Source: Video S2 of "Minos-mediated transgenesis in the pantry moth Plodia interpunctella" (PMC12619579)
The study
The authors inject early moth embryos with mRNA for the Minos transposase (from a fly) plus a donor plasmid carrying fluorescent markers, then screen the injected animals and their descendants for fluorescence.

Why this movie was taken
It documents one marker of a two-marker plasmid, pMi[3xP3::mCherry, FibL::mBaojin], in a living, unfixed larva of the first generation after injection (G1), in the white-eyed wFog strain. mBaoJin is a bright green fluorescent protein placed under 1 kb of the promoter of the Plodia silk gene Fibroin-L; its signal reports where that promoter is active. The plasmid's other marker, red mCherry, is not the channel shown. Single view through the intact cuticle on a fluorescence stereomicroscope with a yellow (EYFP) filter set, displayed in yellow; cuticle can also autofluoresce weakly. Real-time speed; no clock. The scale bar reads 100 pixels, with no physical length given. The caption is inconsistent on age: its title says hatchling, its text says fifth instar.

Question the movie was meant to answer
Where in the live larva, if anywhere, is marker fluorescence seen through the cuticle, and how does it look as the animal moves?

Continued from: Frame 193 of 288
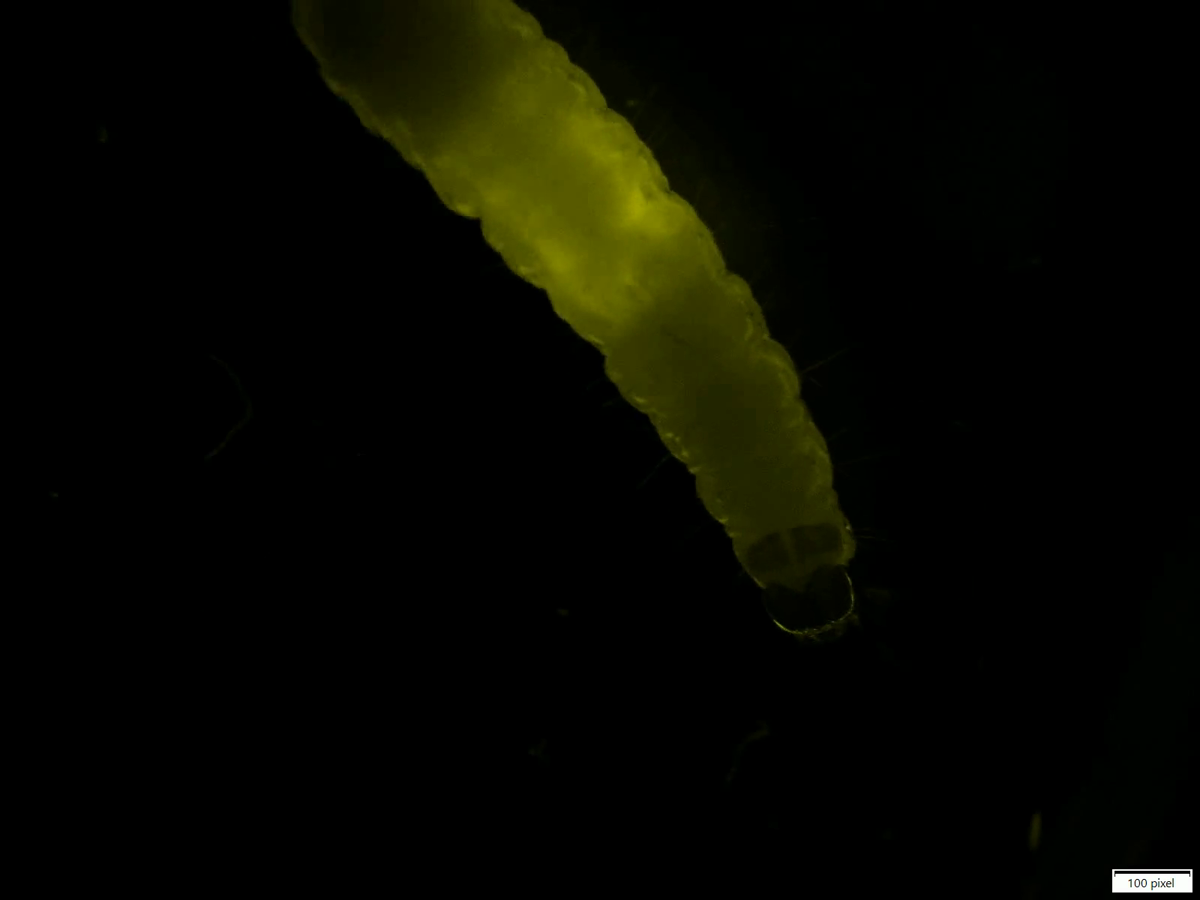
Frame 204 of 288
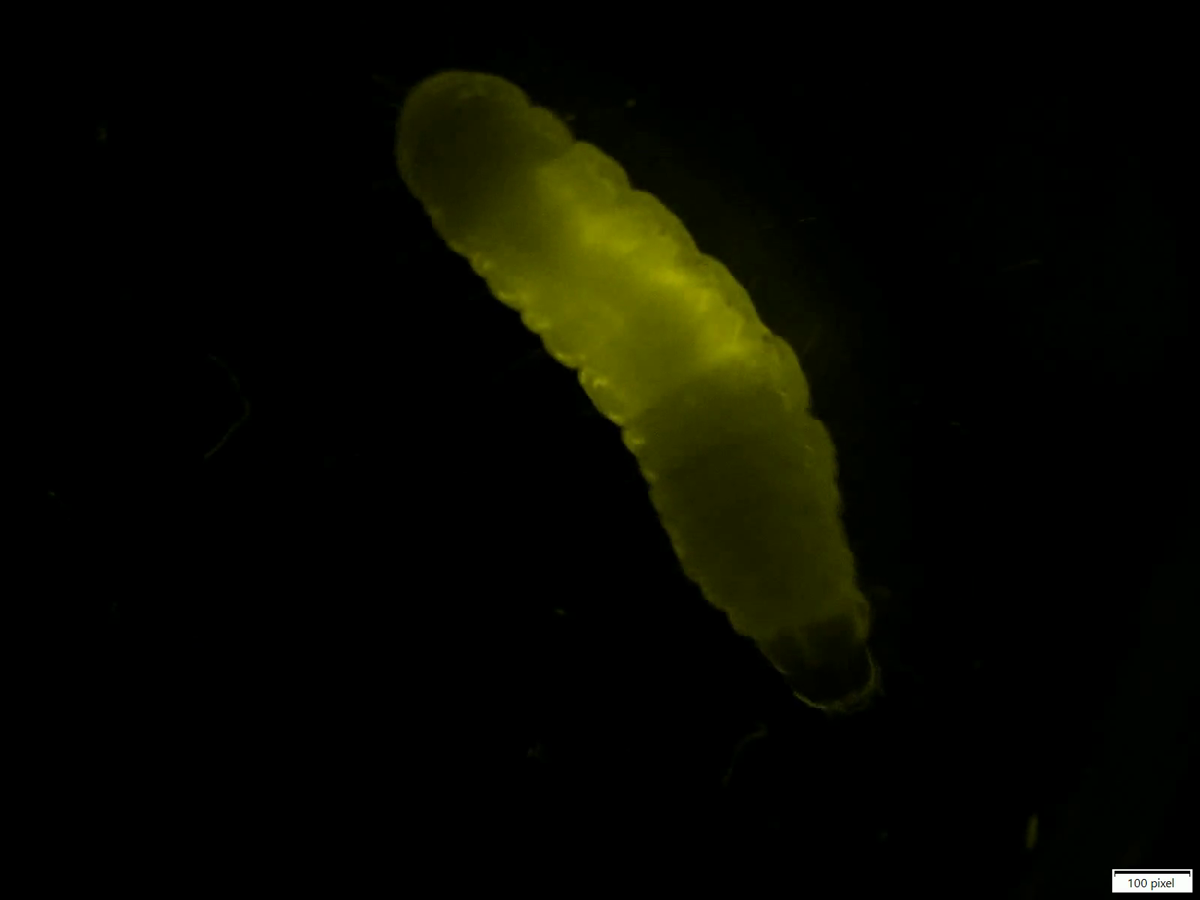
The larva carries the new crawling wave from the mid-body to the thorax. The glowing segments swell and blur first, the dark segments ahead bulge next, and finally the shield blurs as the thorax is probably lifted. The head creeps forward, then advances faster at the end. The rear comes back into view and is still being drawn forward late on, so the trunk stays short. Here the rear has not yet re-anchored, unlike in the first completed step; a following wave may already be starting.

The mBaoJin bands merge at peak compression, then separate as the mid-body slims. The left band returns as a nearly continuous folded streak, the right as weaker patches, probably from roll or uneven gland folding. The front limit again becomes a crisp arc only while the segments ahead bulge, supporting a fold sharpening the end of the fluorescent tissue. The hind end is again dark and no duct glows ahead, so the signal stays confined as expected for posterior silk gland.

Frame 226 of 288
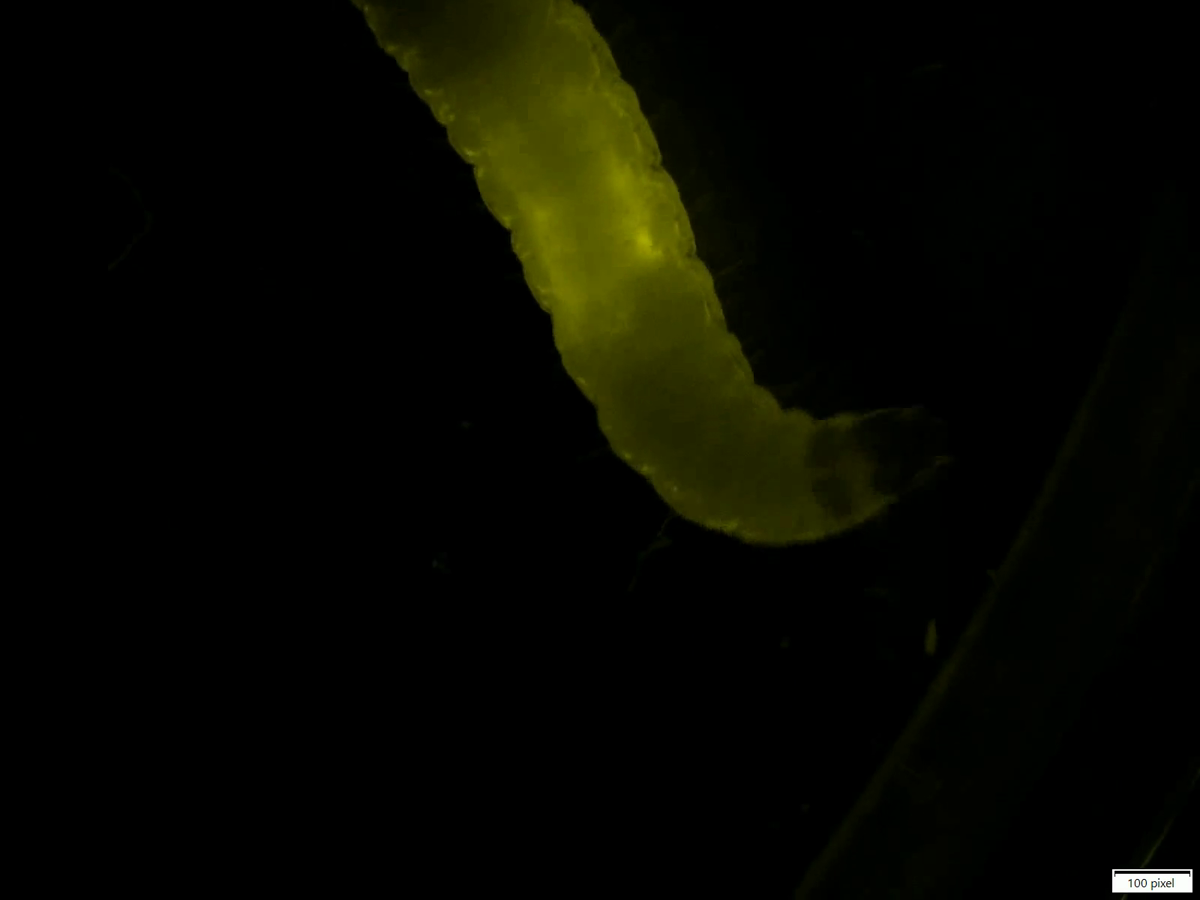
The larva finishes its step and then turns into another leftward search sweep. Early on, the head advances quickly while the rear creeps forward only slightly and then holds against the debris. The rear has therefore re-anchored after all, and no following wave appears. As the dark segments ahead slim and lengthen, muscle relaxation and displaced hemolymph probably push the front out. The head then swings left in a fast phase, and the bend deepens toward the glow while the mid-body barely moves. The prolegs probably hold as left flank muscles shorten. No new thread is visible; the fine fibre beside the thorax was already there.

The crisp arc at the mBaoJin front limit softens as the trunk lengthens, again supporting a fold overlying the true edge. The bands now end separately: the left in a compact bright patch, the right slightly farther forward. This stagger appears before the turn, so bending alone does not cause it, and two ends favour paired glands over one gut column. The curled front still shows no bright duct.

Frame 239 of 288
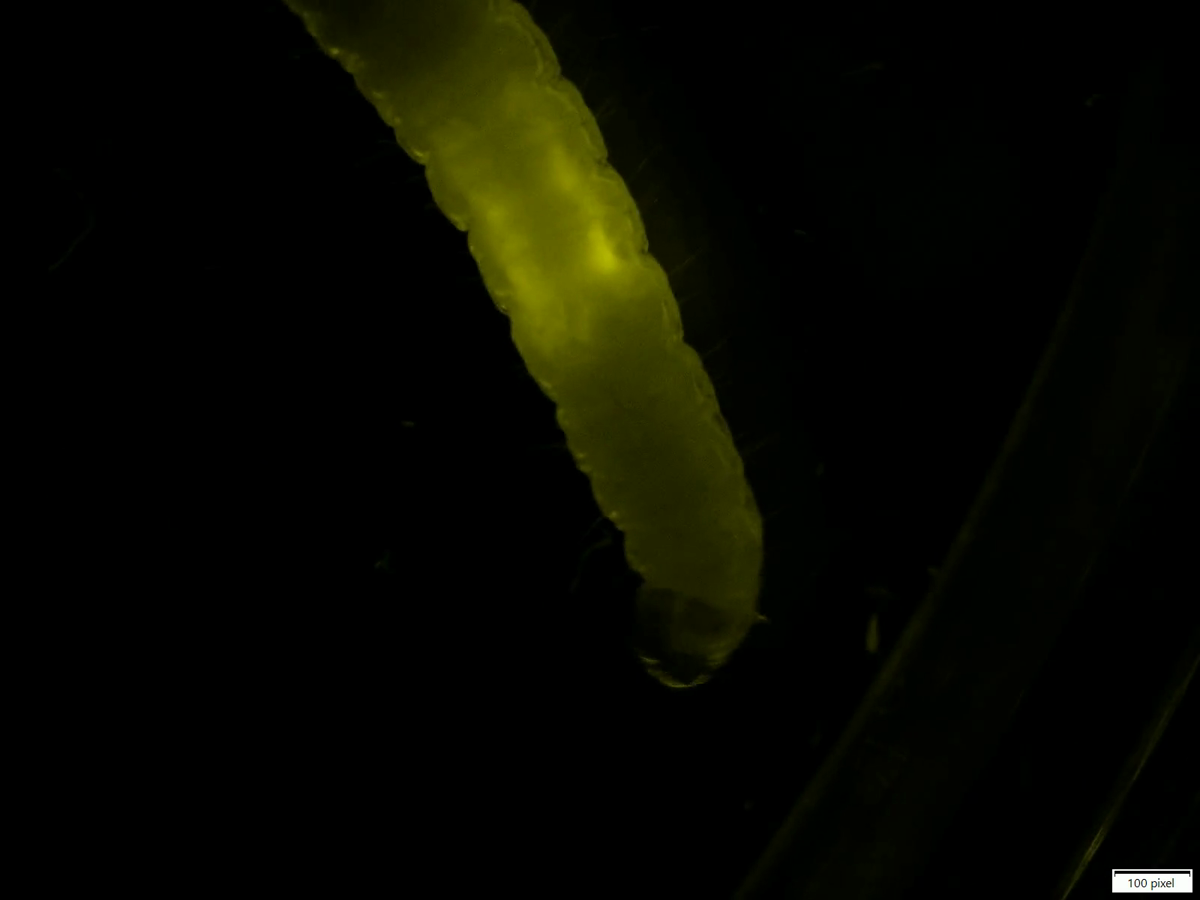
The larva reverses its leftward search sweep. The head and thorax first uncurl quickly, bringing the front almost into line with the trunk, then drift more slowly past the body axis into a shallow rightward bend. Against the debris the glowing mid-body edges only slightly forward and to its left, with no shortening wave, so the prolegs probably still hold while left flank muscles relax and right ones shorten. The dark shield plates sit toward the right of the thorax, with pale left flank exposed beside them, so the thorax has probably rolled to the right. No new thread is visible.

Body and debris blur together mid-swing, then both mBaoJin bands reappear more distinctly, which is refocusing rather than new expression. The right band still ends farther forward than the left patch although the bend has reversed. Unevenly folded paired glands could explain this, but a slight trunk roll or overlying tissue could too. The straightened front still shows no bright duct.

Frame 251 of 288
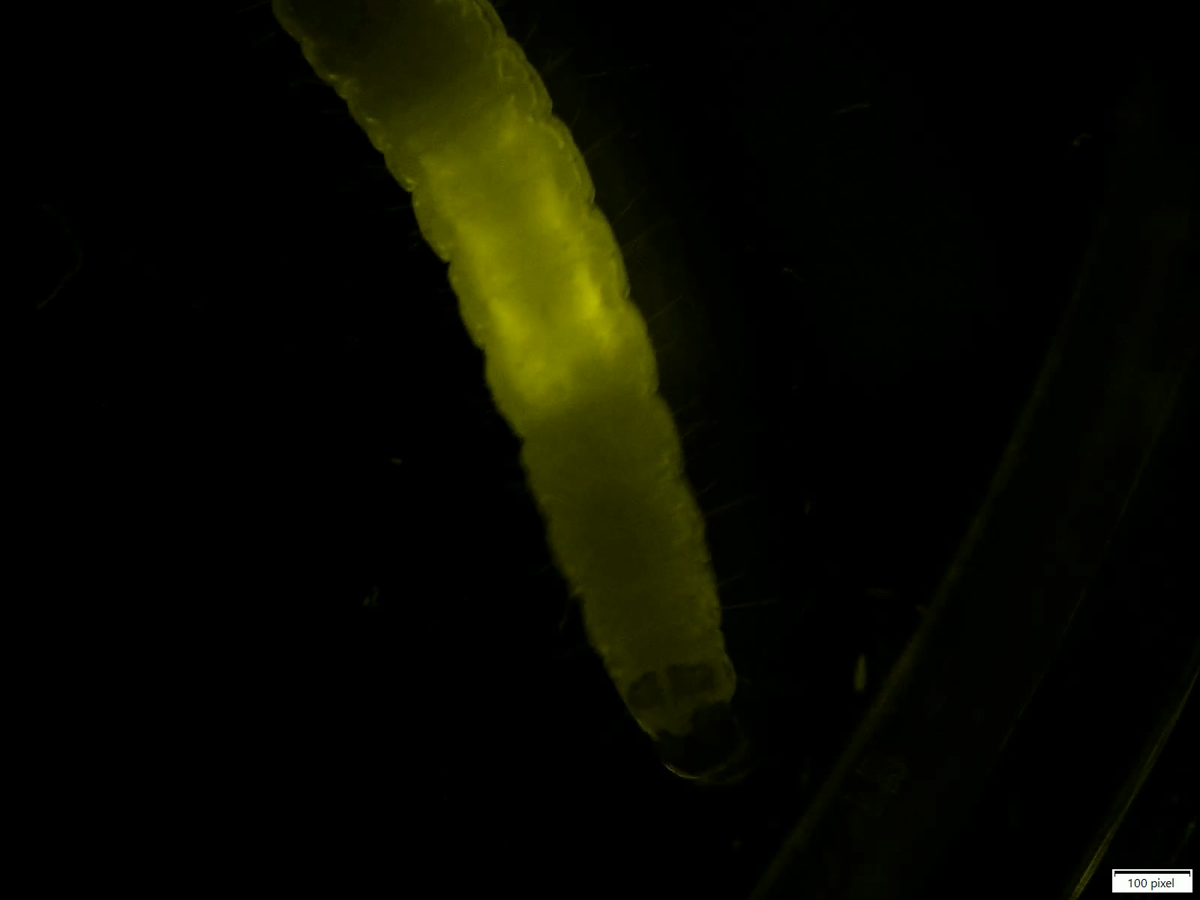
The larva ends its rightward reach by extending the front of its body and swinging it back almost into line. The head first drifts slightly farther right, then advances quickly with a leftward swing and stops, its capsule tipped a little to the left. Much of the trunk's displacement is shared with the debris, so the field is moving too. The glowing mid-body advances far less than the head and bows slightly to its right. With no shortening wave, the prolegs probably hold while displaced hemolymph and relaxing right-side muscles lengthen the front. No new thread is visible.

The shield plates return to the midline, so the thorax has levelled. Both mBaoJin bands now stand out beside a dimmer midline, and the left one reads as a longer streak reaching farther forward. This reduces its stagger with the right band, favouring roll or posture over a fixed difference between glands as part of the cause. Dark segments bound the glow front and rear, and no bright duct appears.

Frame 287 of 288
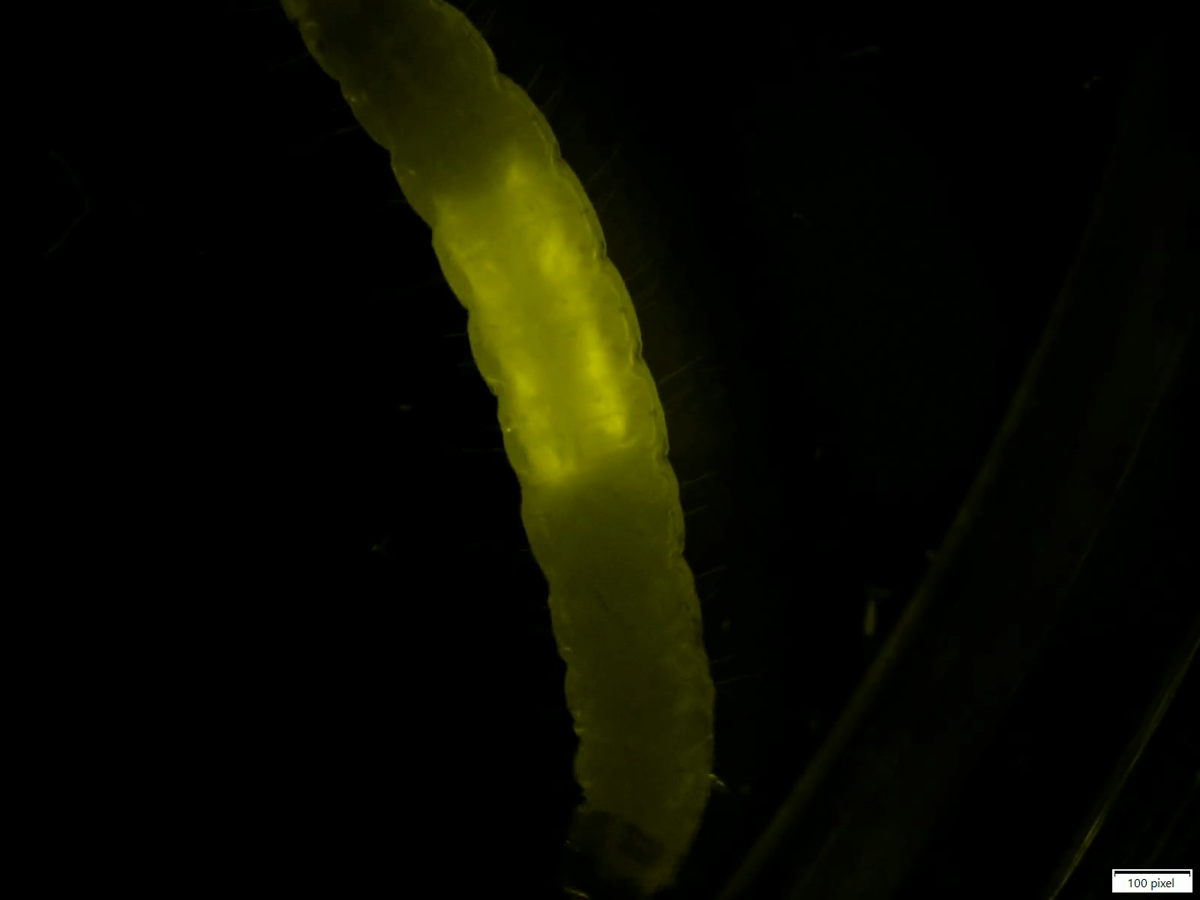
The larva completes another forward step, then bends its head rightward again. It first curls its head right while the trunk stays put. The glowing mid-body then swells and blurs, the dark segments ahead thicken next, and the front extends fastest last. Measured against the debris, the whole trunk has advanced, so a crawling wave has passed forward, probably driven by sequential muscle contraction and displaced hemolymph. No new thread is visible.

The mBaoJin bands blur at the swelling, then sharpen into two long, patchy streaks inside a dim flank margin. At the front, the left streak stops just behind a transverse fold, showing that the fold and the tissue's end are separate. The right streak again reaches slightly farther forward. Across repeated steps and turns, signal keeps its mid-body limits and no bright duct appears. This best fits FibL-driven expression in paired posterior silk glands, though dissection would be needed to confirm that. The head is only about half as wide as the mid-body, whereas hatchlings filmed in the same study have a head about as wide as the trunk, so an older larva is likelier than a hatchling.

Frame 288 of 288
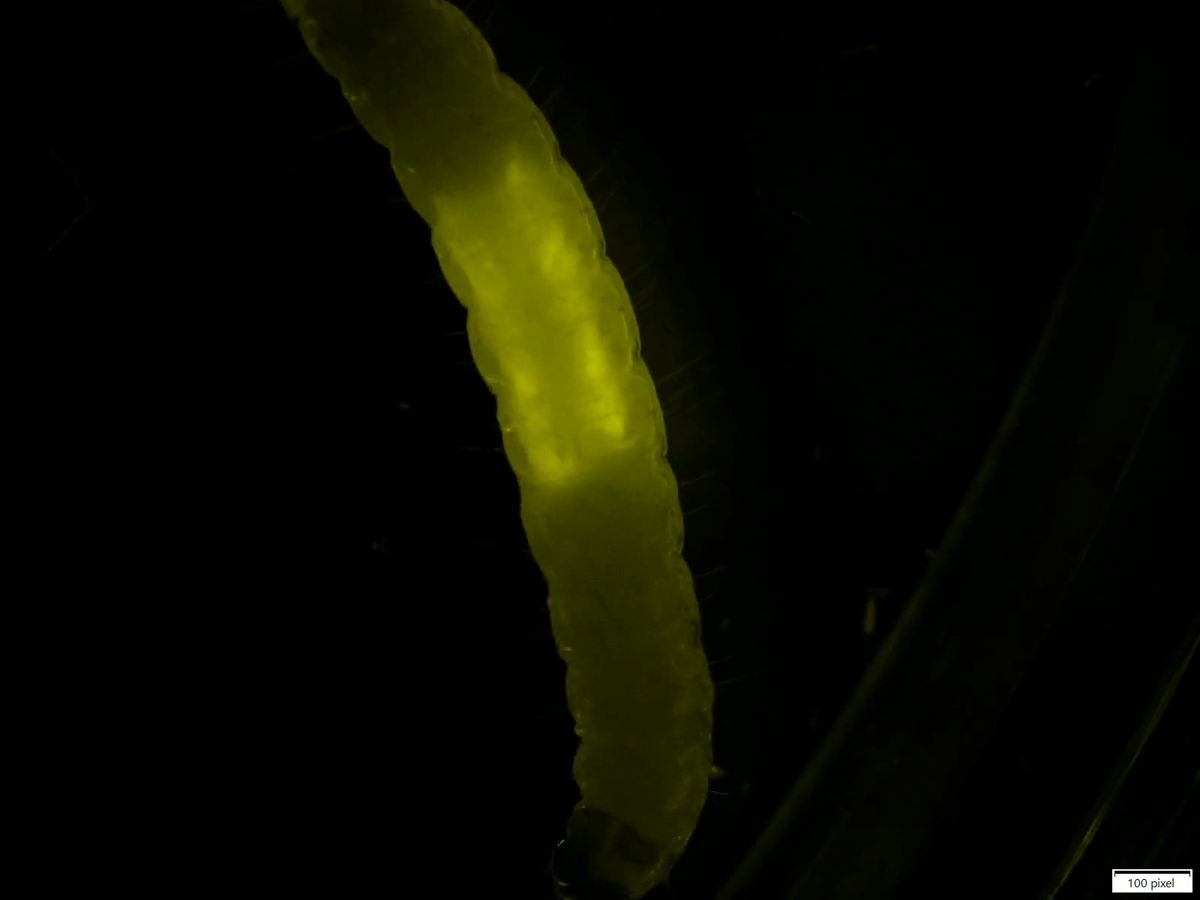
The larva continues the rightward bend it had already begun. In this single frame the head capsule and shield tuck further to its right, while the glowing mid-body and the debris barely move. The change is confined to the thorax and the segments just behind it, with no shortening from the rear. Right-side thoracic muscles are therefore probably still contracting against a trunk held by its prolegs, as in the earlier search sweeps. No new thread is visible.

The mBaoJin signal does not visibly change. Both patchy streaks, the dimmer midline and the front limit keep their places, with the right streak still ending slightly farther forward. The movie therefore ends with signal in the same mid-body segments where it began, moving with the trunk and absent from the bending front. Paired posterior silk glands remain the best fit, but this view alone cannot exclude fluorescent tissue beside the gut or weak, deeper signal elsewhere.

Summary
In *Plodia*, paired tubular glands make silk. Posterior gland cells express fibroins, including Fibroin-L, and run beside the gut from the third to the fifth abdominal segment; the middle gland, which makes sericins, lies beneath the gut, and a thin anterior part leads to the spinneret (PMC12661448). Here a 1 kb Fibroin-L promoter drives mBaoJin, so signal marks cells where that fragment has been active.

With no clock, times are frame numbers. The larva already carried strong signal at frame 1, only in about the middle third of its length. It crawled by shortening that spread from rear to head, then extended its front; waves passed at about frames 10–30, 50–69, 138–162, 190–213 and 266–280, each moving the trunk forward by roughly a tenth to a quarter of a body length. Muscle contraction and displaced hemolymph probably drove this. Between waves it swept its head and thorax left and right (33–49, 69–138, 162–190, 213–266), with the trunk probably held by prolegs. The signal shortened and blurred with each wave, then resolved again into two patchy bands. These rapid changes reflect geometry and focus, not promoter activity. No new silk was visible.

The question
The movie answers the first part clearly: fluorescence is visible through the cuticle, in two lengthwise, patchy bands flanking a dimmer midline in the mid-body (frames 1, 79, 251, 288). As the animal moves, the bands curve, crowd and stretch with the trunk, merging briefly during compression (between 193 and 204). Head, thorax and hind end show only faint, autofluorescence-like glow, and no bright anterior duct appears.

It answers only partly which tissue glows. Paired posterior silk glands fit best: their known place beside the gut matches the bands, and G2 larvae in the study's other movies of this marker show the same two mid-body bands. Nearby fluorescent tissue and weak, deep signal remain possible, segments cannot be counted reliably, and no non-transgenic sibling is shown. The movie does not show mCherry. A head only about half as wide as the mid-body makes an older larva likelier than a hatchling, but does not fix the instar.

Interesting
1. The signal stops abruptly in front, with no bright continuation toward the head (1, 79, 288). mBaoJin may stay inside posterior cells rather than entering stored silk, or signal in the middle gland may be hidden beneath the gut. The limit is clear; the explanation is uncertain. Dissected glands and spun silk could be imaged, the larva viewed from below, and the construct checked for a secretion signal.

2. The right band often reaches farther forward than the left (1, 226, 288), though the gap narrows at frame 251. The bands are also patchy. Uneven gland folding or body roll is likelier than unequal expression, but I have low confidence. Confocal imaging of both dissected glands, in several siblings, would separate these.

3. During steps, the crisp edge at the front limit softens and reforms (157–226), and a fold lies apart from the left band's end at frame 287. The glands may slide slightly relative to the body wall; in *Manduca* caterpillars, the gut does so during crawling. This is speculative. Bright patches could be tracked against setae with focus and roll controlled.

